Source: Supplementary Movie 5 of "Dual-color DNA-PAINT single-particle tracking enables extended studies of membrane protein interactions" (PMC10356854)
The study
The authors label membrane proteins with a DNA docking strand, to which short dye-carrying imager strands from solution bind and unbind, and test this for following single molecules on supported lipid bilayers and on living cells.

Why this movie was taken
It is an example of the labelling on a live cell. A Jurkat T cell (human T cell line) expresses a model transmembrane protein, which the text gives as SNAP-CD86tm-FKBP-GFP, labelled through its extracellular SNAPtag; imager strands carry Cy3B. Single panel, greyscale TIRF microscopy at room temperature, showing fluorescence close to the glass; free imager strands in solution also give background. The paper says cells appear as dark shadows in these videos. Yellow boxes mark molecules localized by software; the red box and red line mark one chosen molecule and its trajectory. Listed at 80 ms per frame, replayed at 25 fps; printed clock 0.00 to 45.60 s. Scale bar 5 µm. The exact coating of the glass for this movie is not stated.

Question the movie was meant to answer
Can individual labelled proteins be seen and followed on a living cell, for how long, and how do their position and brightness behave over time?

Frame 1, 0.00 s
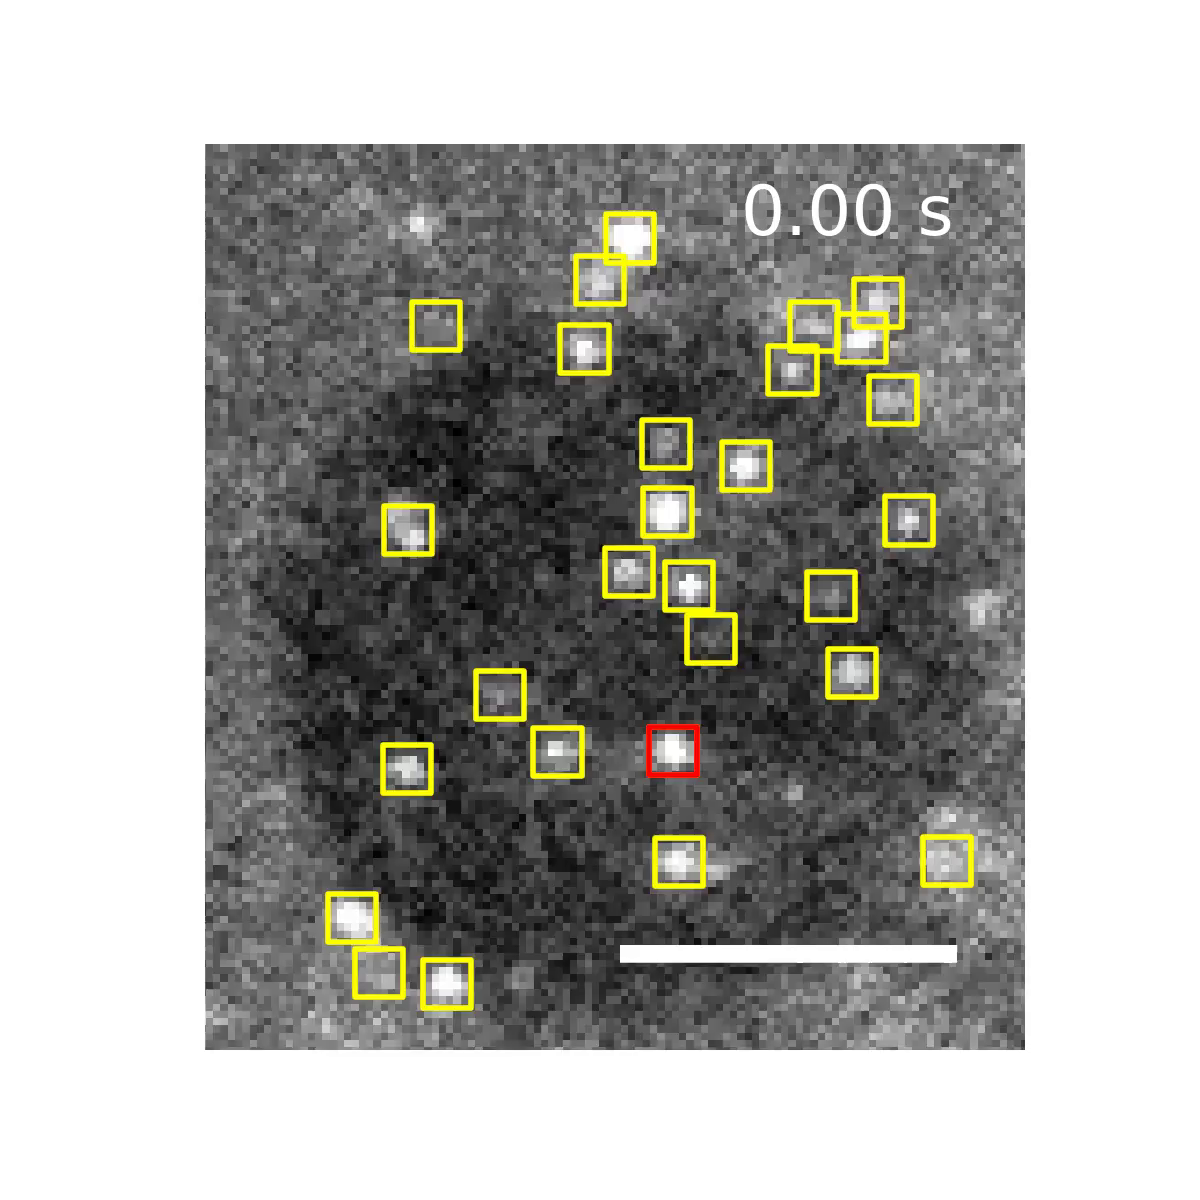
The Jurkat cell is resting against the glass and displaying the model protein on its surface, where DNA-tagged copies now carry fluorescent imager strands. The cell body and its close contact keep imager-containing solution out of the thin TIRF layer, so the cell appears as a shadow about 10 µm across, roughly the size of a whole T cell.

The CD86 transmembrane segment anchors each protein in the bilayer, with SNAP and its docking strand outside the cell. Imagers must diffuse into the narrow cleft under the cell to reach them. Base pairing holds a Cy3B dye until the duplex separates or the dye bleaches. In the original version of this labelling, one long docking strand takes up to six imagers at once and exchanges them continuously, so a track can outlive any single dye [PMC8295357]; whether this strand is of that kind is not stated. In another cell type, single-pass receptors diffuse at about 0.2-0.4 µm²/s, slowed partly by the cortical actin beneath [PMC5579168].

Well-separated, diffraction-limited spots lie across the contact, so imagers do reach its centre. They mark only the copies occupied now, not all the protein. Their unequal brightness could reflect height above the glass, motion during exposure or more than one dye. Spots at or beyond the cell's edge may be membrane there or imager stuck to glass. The chosen molecule is bright and isolated beneath the cell; its mobility and how long it stays lit are still unknown.

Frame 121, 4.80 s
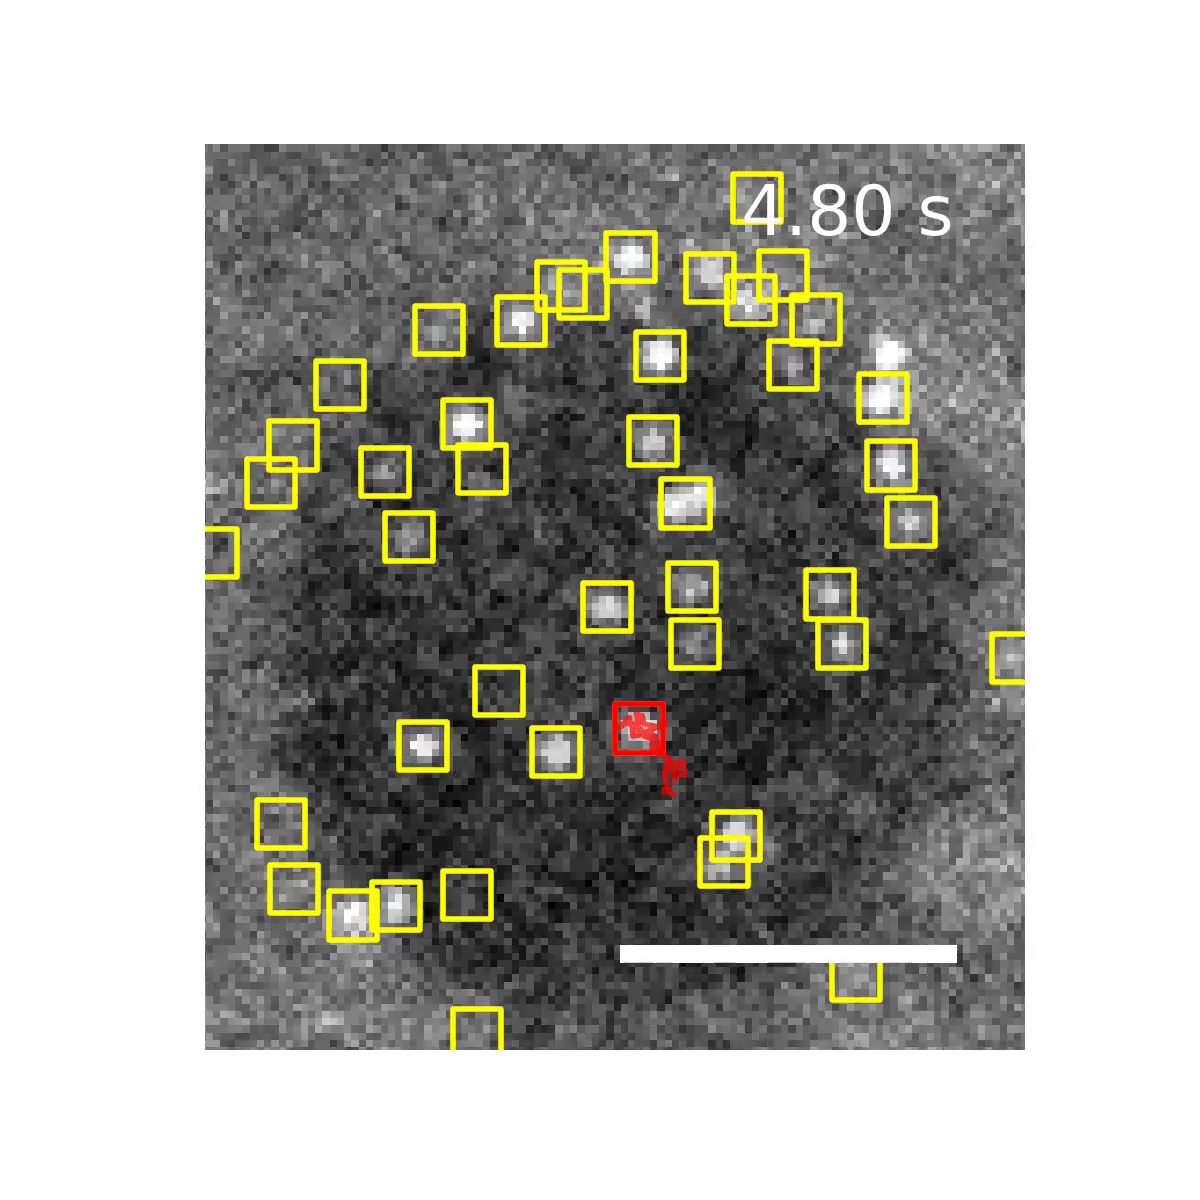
The chosen CD86-anchored protein is diffusing laterally in the membrane under the cell and is still bright after 4.8 s. It wanders about 1 µm from its start, doubles back, moves about 0.7 µm between 3.2 and 4.0 s, then swings by up to 0.7 µm around its new position and ends about 0.6 µm from its start. Reversals like these suggest a random walk rather than motor transport. Its steps give about 0.15 µm²/s, plausible for a single-pass protein, and nothing here requires a trap. Its steady brightness shows that the docking strand stays occupied, but not that one imager has stayed on it, because exchange or several bound dyes would look the same.

Other molecules behave differently. Several spots under the cell, including a close neighbour of the chosen molecule, return to the same place throughout, so they are probably proteins held at the contact or imager stuck to glass. Near the centre, a bright signal splits, smears and shifts, consistent with several dyes passing close together or on one moving membrane structure. The shadow's outline holds, so whole-cell movement does not explain the wandering.

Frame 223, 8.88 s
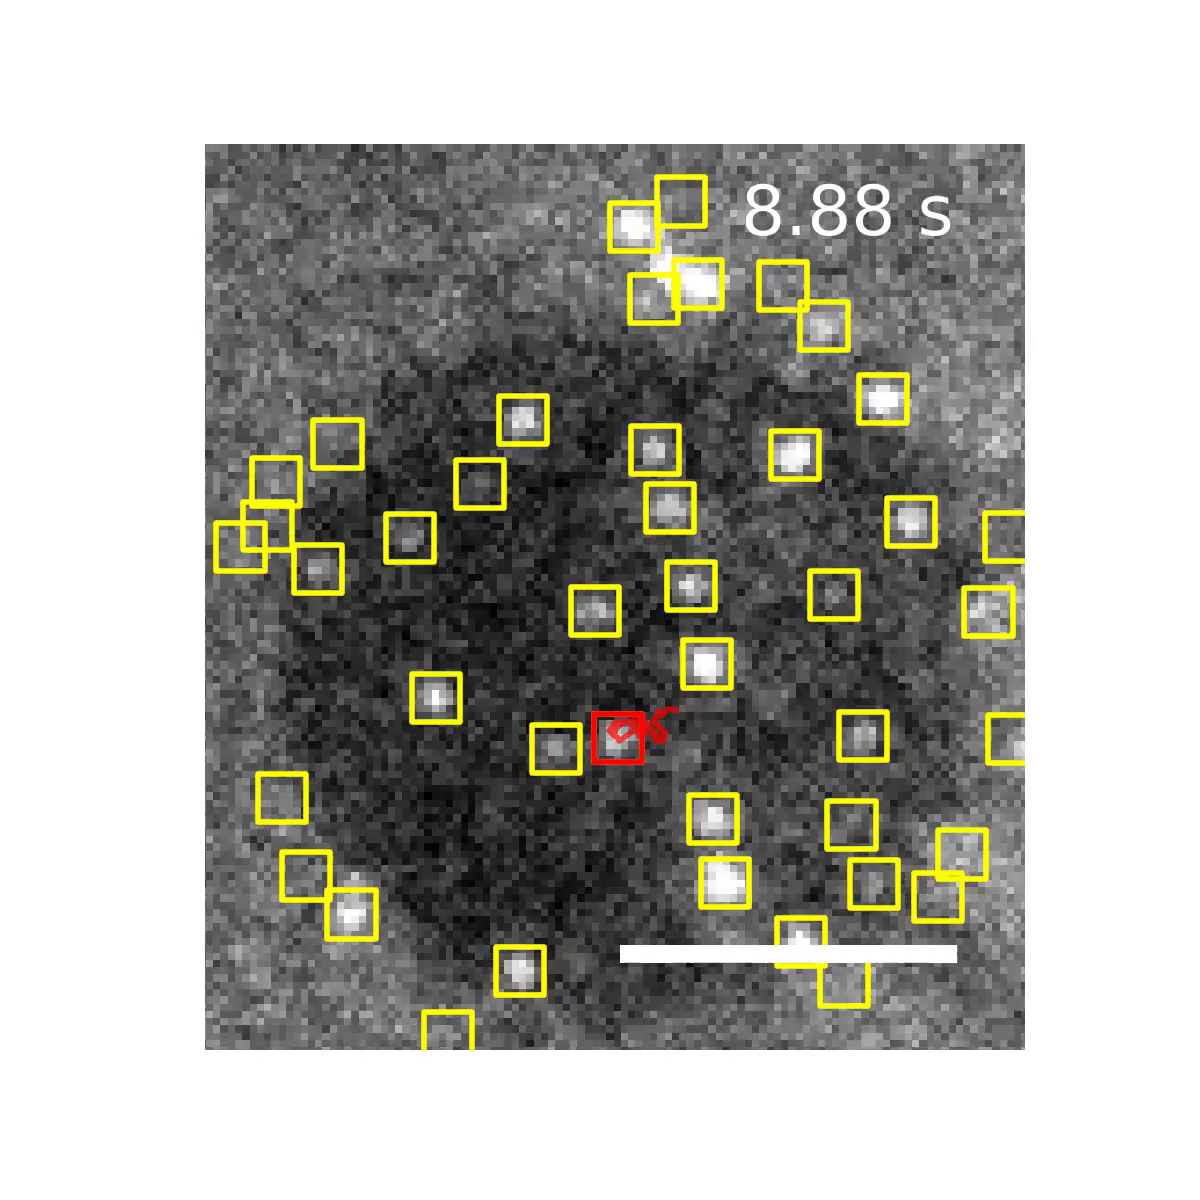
The chosen CD86-anchored protein dims lastingly while it keeps diffusing, as expected if its docking strand loses a dye. Between about 6 and 7.5 s its brightness falls by roughly a quarter to a third and does not recover. The fixed neighbour drops by about a third near 5.8 s, while other fixed spots hold steady, so a change in illumination does not explain it. Loss of one of several imagers, or bleaching, fits both; the chosen protein rising slightly from the glass is also possible for its own slower fall. Tracking continues through it, so some dye remains bound.

The protein moves about 0.5 µm back the way it came by 5.6 s, stays in that area until about 7 s, then crosses back roughly 1 µm by 8 s, and ends only about 0.35 µm from where the interval began. Its steps give about 0.08 µm²/s, slower than before, which could be partial hindrance or chance.

The bright central signal now resolves into at least two populations, favouring dyes passing close together over a single moving structure. One spot stays in place, while another appears to leave it, pass a second stationary spot and end about 2 µm away, although identity across these gaps is inferred. Near the lower edge of the contact, spots merge and separate again, probably by crossing within the resolution limit; this alone does not show binding.

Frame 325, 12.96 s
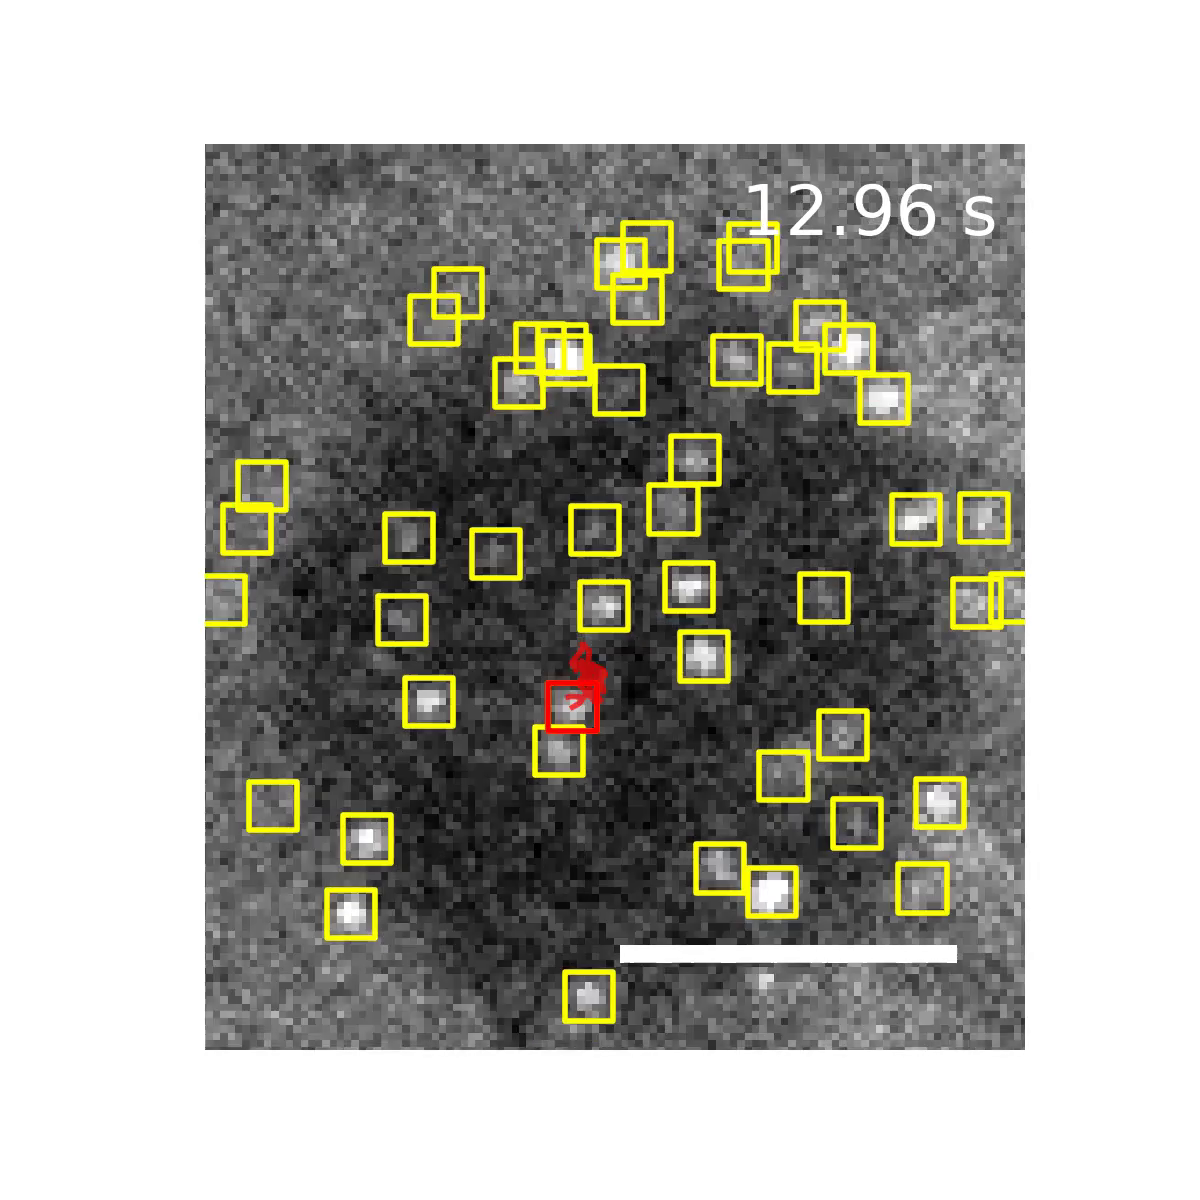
The chosen CD86-anchored protein keeps diffusing in the membrane under the cell and is still tracked at 12.96 s, at the lower brightness it reached in the previous interval. That level now holds, so some dye stays on the docking strand, but the earlier fall means that the original set of imagers probably did not survive intact. It shows no sampled pause this time, moving about 0.5-1 µm every 0.7 s in changing directions, yet it ends only about 0.8 µm away. That implies roughly 0.14 µm²/s, close to the first interval, and weakens the case for lasting actin confinement. It comes within about 0.5 µm of its stationary neighbour at 10.72-10.88 s, then leaves, so nothing suggests capture.

Several other spots have held their places for another 4 s, still compatible with trapped protein or imager on glass. In contrast, a bright molecule apparently travels about 1.8 µm from inside the contact to the cell margin, passing a stationary spot there. If these sightings are one molecule, at least some edge spots are mobile membrane protein. Spots near the contact's lower edge again merge and separate, most simply explained by crossing paths.

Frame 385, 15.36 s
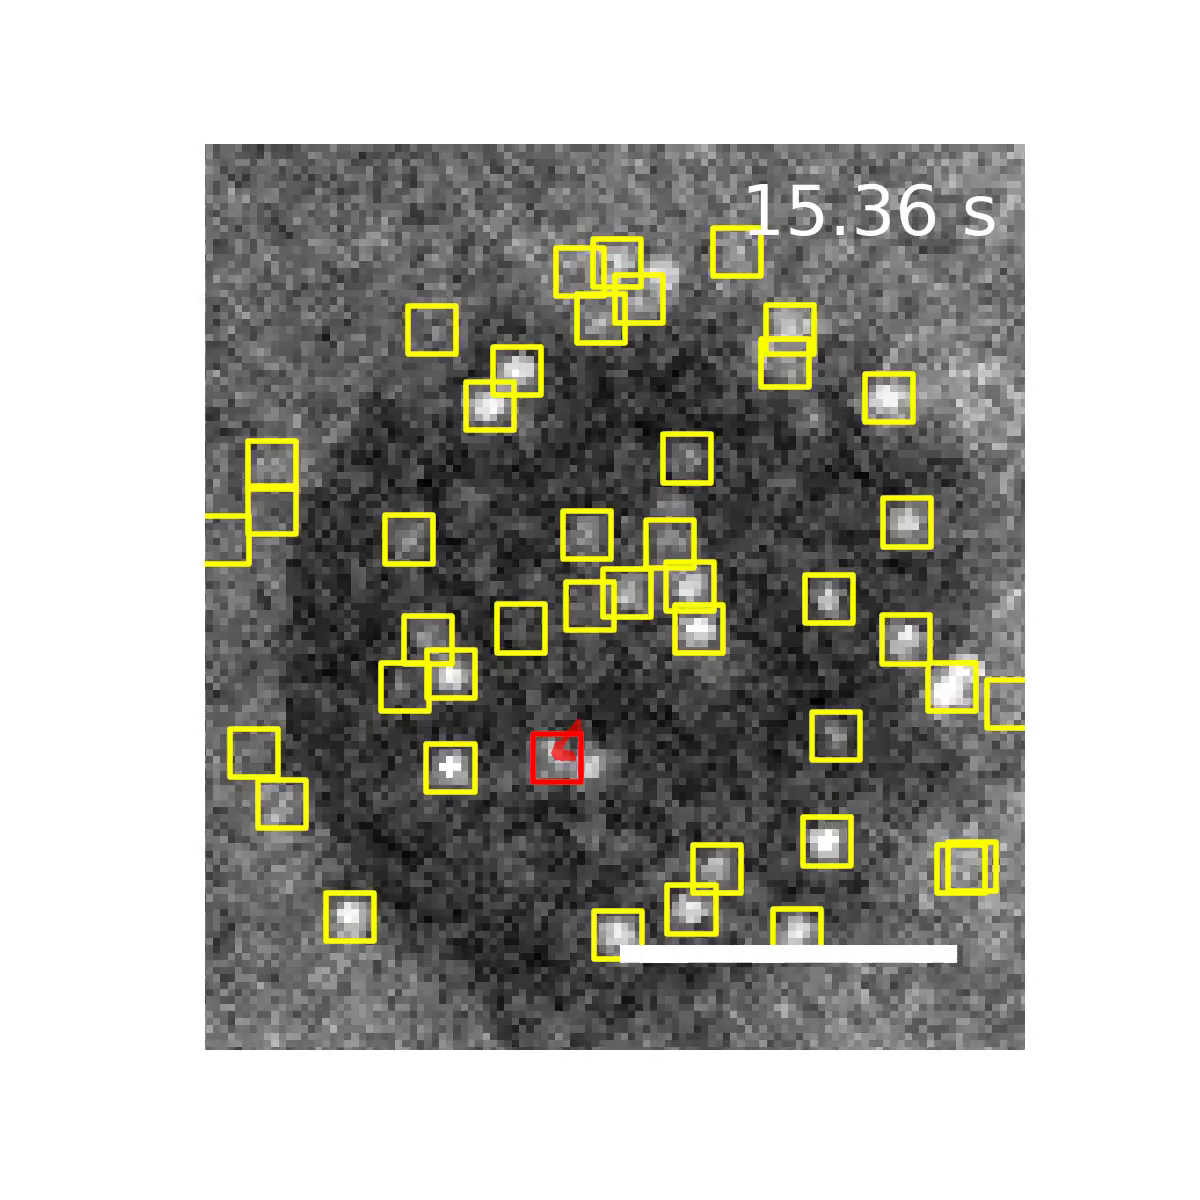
The chosen protein meets its stationary neighbour, and from here its identity is uncertain. The two are almost superimposed at 13.36 s. By 13.76 s the track marked as chosen sits exactly where the neighbour had been and stays near there, while a brighter spot lies about 0.8 µm away, overlaps it again by 14.56-14.96 s, then reappears beside it at 15.36 s. The software probably swapped the labels, leaving the diffusing protein in the unselected spot, though brief trapping with the neighbour displaced is possible. Repeated close passes do not show dimerization. The track therefore follows one protein securely only to about 13.4 s, whatever number of imagers it carried in that time.

Near the centre, one protein creeps from about 1 µm to 0.6 µm of a fixed spot and lingers, suggesting slow membrane mobility rather than attachment to glass. Another bright molecule apparently travels about 1.7 µm from the margin into the contact, so membrane protein probably enters as well as leaves.

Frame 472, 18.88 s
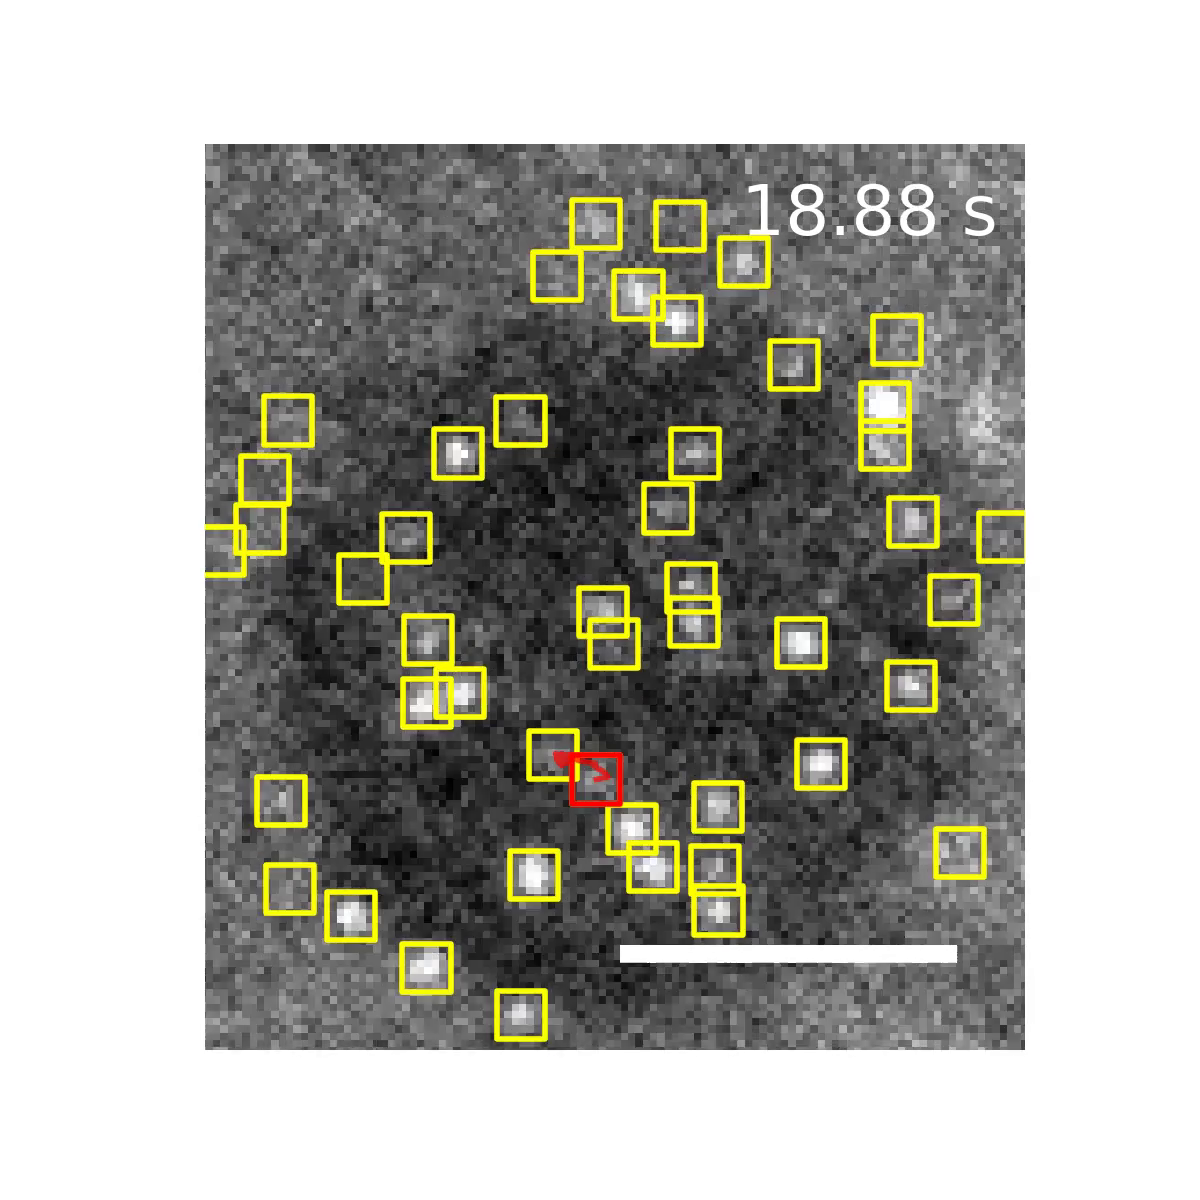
The selected track now mostly reports the fixed site, not the freely diffusing protein. From 15.36 to 18.24 s it stays within about 0.2 µm of the stationary neighbour's old position, strengthening the swap interpretation. The brighter companion overlaps the site by 15.92 s and is never seen to leave, while the combined signal slowly dims. At about 18.6 s two spots separate there: the label goes with a faint one, about 0.7 µm away by 18.88 s, and a spot remains at the site. No other spot is seen approaching beforehand, so the faint molecule was probably already there. It may be the companion, held for nearly 3 s and dimmed by dye loss, although a protein newly lit at the site is also possible.

Elsewhere, two bright molecules near the cell's upper left margin merge at 15.92 s, separate by 16.16 s, come close again and then part by more than 1 µm as one moves out to the margin, where it fades from view by about 17.7 s. They therefore cross without forming a dimer. The bright spot left of the selected track, previously in place, wanders about 1.4 µm, so it is probably mobile membrane protein. Several central spots remain fixed.

